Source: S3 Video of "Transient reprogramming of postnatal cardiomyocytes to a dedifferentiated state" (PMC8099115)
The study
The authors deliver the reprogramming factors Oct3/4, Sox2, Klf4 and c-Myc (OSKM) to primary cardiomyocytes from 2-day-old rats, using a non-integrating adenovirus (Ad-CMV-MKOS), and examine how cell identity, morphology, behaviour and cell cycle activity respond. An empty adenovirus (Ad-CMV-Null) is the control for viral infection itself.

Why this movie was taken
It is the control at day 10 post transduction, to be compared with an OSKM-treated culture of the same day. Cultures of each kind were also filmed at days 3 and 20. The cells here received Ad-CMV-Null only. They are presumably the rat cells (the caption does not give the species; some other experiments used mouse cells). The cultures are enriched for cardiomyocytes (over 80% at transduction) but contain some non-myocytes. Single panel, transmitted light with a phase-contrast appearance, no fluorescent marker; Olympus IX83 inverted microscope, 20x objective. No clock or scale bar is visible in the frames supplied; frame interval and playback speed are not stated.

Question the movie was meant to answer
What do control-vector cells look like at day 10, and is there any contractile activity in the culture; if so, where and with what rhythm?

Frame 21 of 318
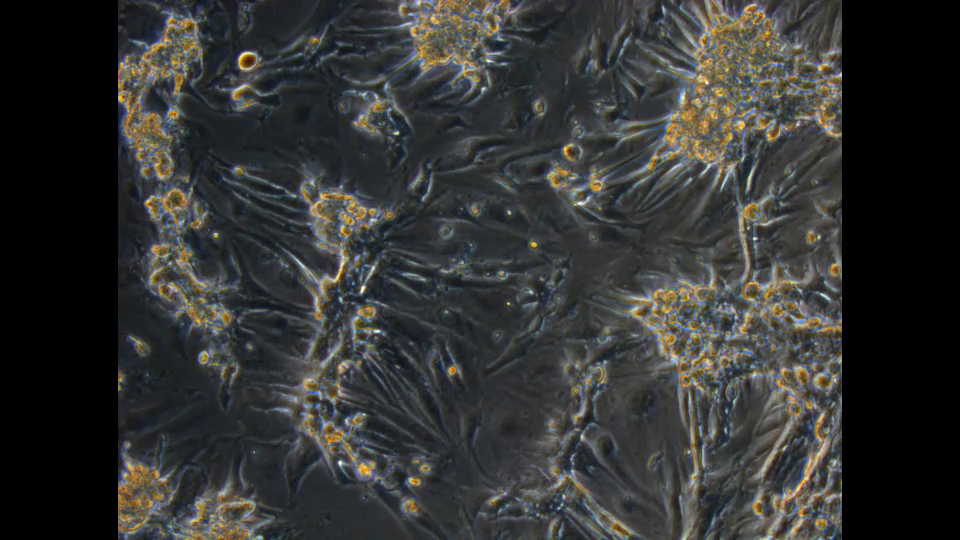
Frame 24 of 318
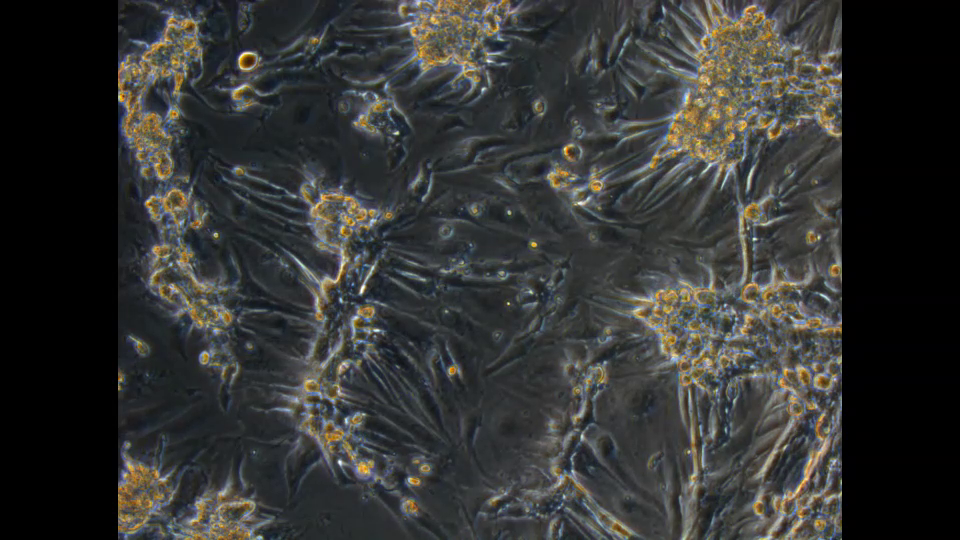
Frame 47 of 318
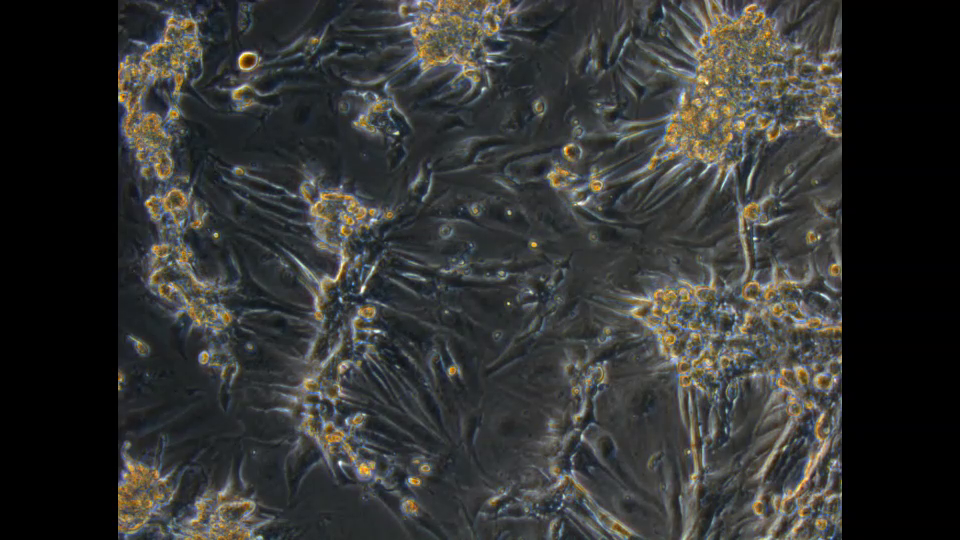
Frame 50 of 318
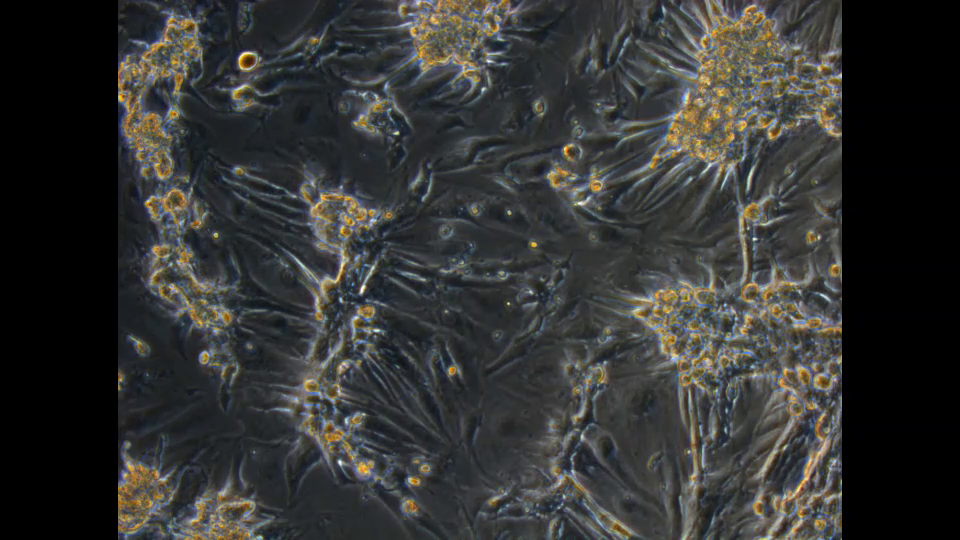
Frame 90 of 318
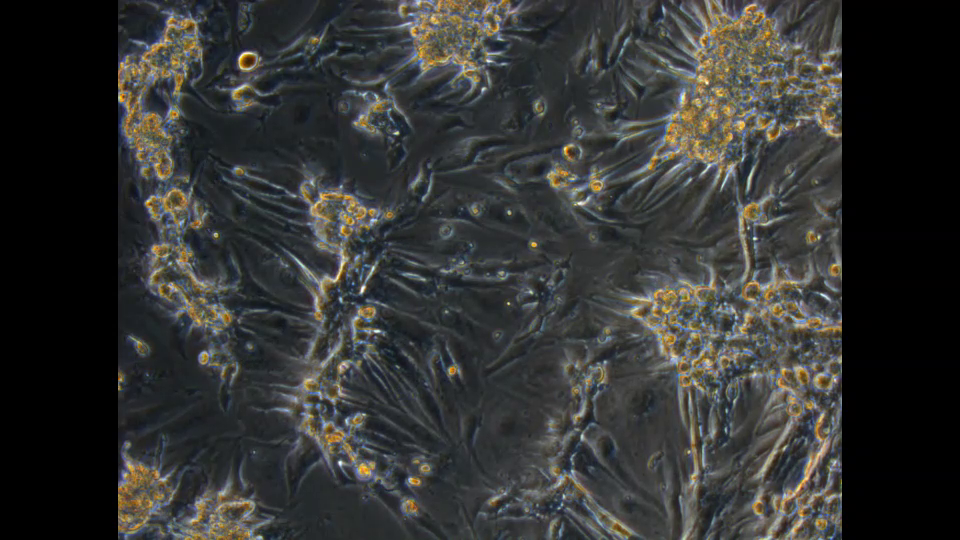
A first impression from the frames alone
The top-edge cluster alternates long and short intervals, like an oscillator with its own period that is captured on every second beat. The notes time its contractions at about frames 11, 21, 37, 47, 63, 73, 89, 99, 118 and 125. The gaps alternate at roughly 10 and 16 frames (10, 16, 10, 16, 10, 16, 10, 19, 7). The solitary contraction comes about 16 frames after the shared one, and the next shared one comes early, about 10 frames later. The mean of 13 in the notes hides this. A regular driver with two-to-one exit block should fire evenly. Inference: this cluster has an intrinsic period near 16 frames, and a separate source of about 26 frames captures and resets it, reaching it just before the rest of the field. Its impulses enter but do not leave. Protected or partly coupled foci of this kind are known as parasystole. After frame 131 the mean interval of both the cluster and the field is about 16 frames, which fits this cluster then driving the field. A bigeminal rhythm inside the cluster, such as re-entry, is the main alternative.

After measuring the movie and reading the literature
Heart-cell cluster beats short-long while neighbours skip beats
In one control dish of heart cells, one clump beat in a repeating short-long rhythm for five cycles while most of the visible tissue followed only every second beat, and then the tissue switched to following every beat; the cause was not tested.

What causes this rhythm is untested: there is no electrical recording, no intervention and no view beyond the frame. What is seen is solid but single: one cluster in one movie.

A clump of heart cells at the top edge of this control culture beats twice for each beat of the tissue around it, at unequal intervals. The film holds one new image per 3.24 frames, so single intervals are coarse. The rhythm repeats every 26.5 frames, slightly out of step with eight images, so cycles can be folded into one waveform. Folding gives 9.3 and 17.2 frames, and an even 13-frame rhythm fits badly. Without any template, 5 of 5 short and 4 of 4 long intervals agree, and the short interval survives removal of each cycle. Image renewal therefore did not create the alternation.

The right-hand field, taken as the tissue at large, stays still on 5 of 5 solo beats. From frame 139 it follows 11 of 11. The cluster moves first in 16 of 16 pairs, by 3.4-6.2 frames. Elsewhere, the bottom-left cluster misses beats once the field speeds up, so block between regions does occur in this dish.

The reader inferred a focus with its own 16-frame period, captured by a slower separate source. This is neither shown nor refuted. In its favour, long intervals resemble later cycles. Against it, the cluster leads in both epochs, and solo and shared beats look alike in timing and pattern. I lean, at about 40%, to a source at or just beyond the cluster, a weak junction, and a delaying effect of the field's reply. Intervals are short after 5 of 5 unfollowed beats and longer after 16 of 16 followed ones, but all unfollowed beats belong to the same alternation. A direct test for resetting in the later part was inconclusive (spread 2.24 against 2.69 frames, n = 12). The cluster's second hump, timed to the field, may be pulling. Nor does my reading explain why early solo beats failed while later, closer beats passed. An off-frame driver at half the field's period also remains open. Classical parasystole fits least, because coupling is fixed.

None of 4 testable other movies shows a separate rhythm; the same analysis does find the cluster here. The paper reports only that cells contract. Resetting and bigeminal locking of cell clusters are known. Cutting the cluster free while imaging calcium would decide: near 9 frames favours feedback, near 17 favours capture.

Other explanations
(1) Reader's model: own period 16-17, captured every second beat by a separate 26.5-frame source; about 27%. FOR: solo follows shared by 16.4-17.9 (4 of 4), close to later cycles (mean about 16). AGAINST: no second source seen; the lead must be alike by coincidence; no different entry point seen. Fixed coupling fits entrainment better than classical parasystole. It is not refuted.
(2) Off-frame driver near 13.25 frames, reaching the cluster with alternating delay and the field 2:1; about 17%. FOR: field interval falls from about 26.5 to 13-15, near half. AGAINST: needs delays alternating by about 8 frames, not measurable here.
(3) Bigeminy or re-entry inside or upstream; about 15%. FOR: fixed coupling. AGAINST: no moving wave or different pattern resolved, but three frames per image could hide one.
(4) Sampling or compression artefact; <1%: excluded by folding and its leave-one-cycle-out check.
(5) Passive tugging; <1% for main beats (cluster alone on 5 of 5, first on 16 of 16); open for the hump.

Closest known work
NEAREST: PMC12900431 (opened, passages), phase resetting of beating hiPSC-cardiomyocyte spheroids under periodic stimulation, N:M locking, modulated parasystole with conduction delay. Same: reset of a focus by delayed outside beats; bigeminal patterns. Differs: imposed stimuli and patient ECGs.
PMC3123623 (opened, passages): two cardiomyocyte networks joined by fibroblasts lose and regain synchrony. Same: weak bridges, switching. Differs: no short-long or 2:1 pattern in the passages read.
PMC4452796 (opened, passages): neonatal rat monolayers with several activation sites, re-entry, unstable intervals. Differs: no 2:1 cluster-to-field pattern in the passages read.
PMC8178324 and PMC6864514: abstracts only; cluster synchronisation, source-sink mismatch.
LEFT AS NEW: one spontaneous example, seen by contraction in a cell culture, of fixed short-long beating with 2:1 following that turns to 1:1.

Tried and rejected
Distance-to-median traces were too weak for the cluster. Shared-template onset fitting fell into local minima. Lags in a check came from a search centred on the expected lag, so they were replaced by unconstrained ones. Optical flow could not separate traction from contraction in the hump. A cell near x = 570 did not follow the cluster when folded; small strands near x = 240, 300 and 380 did. The reset test was inconclusive. Eight literature searches found no match; the tool finds only openly licensed papers and older work on heart-cell aggregates may be missed.

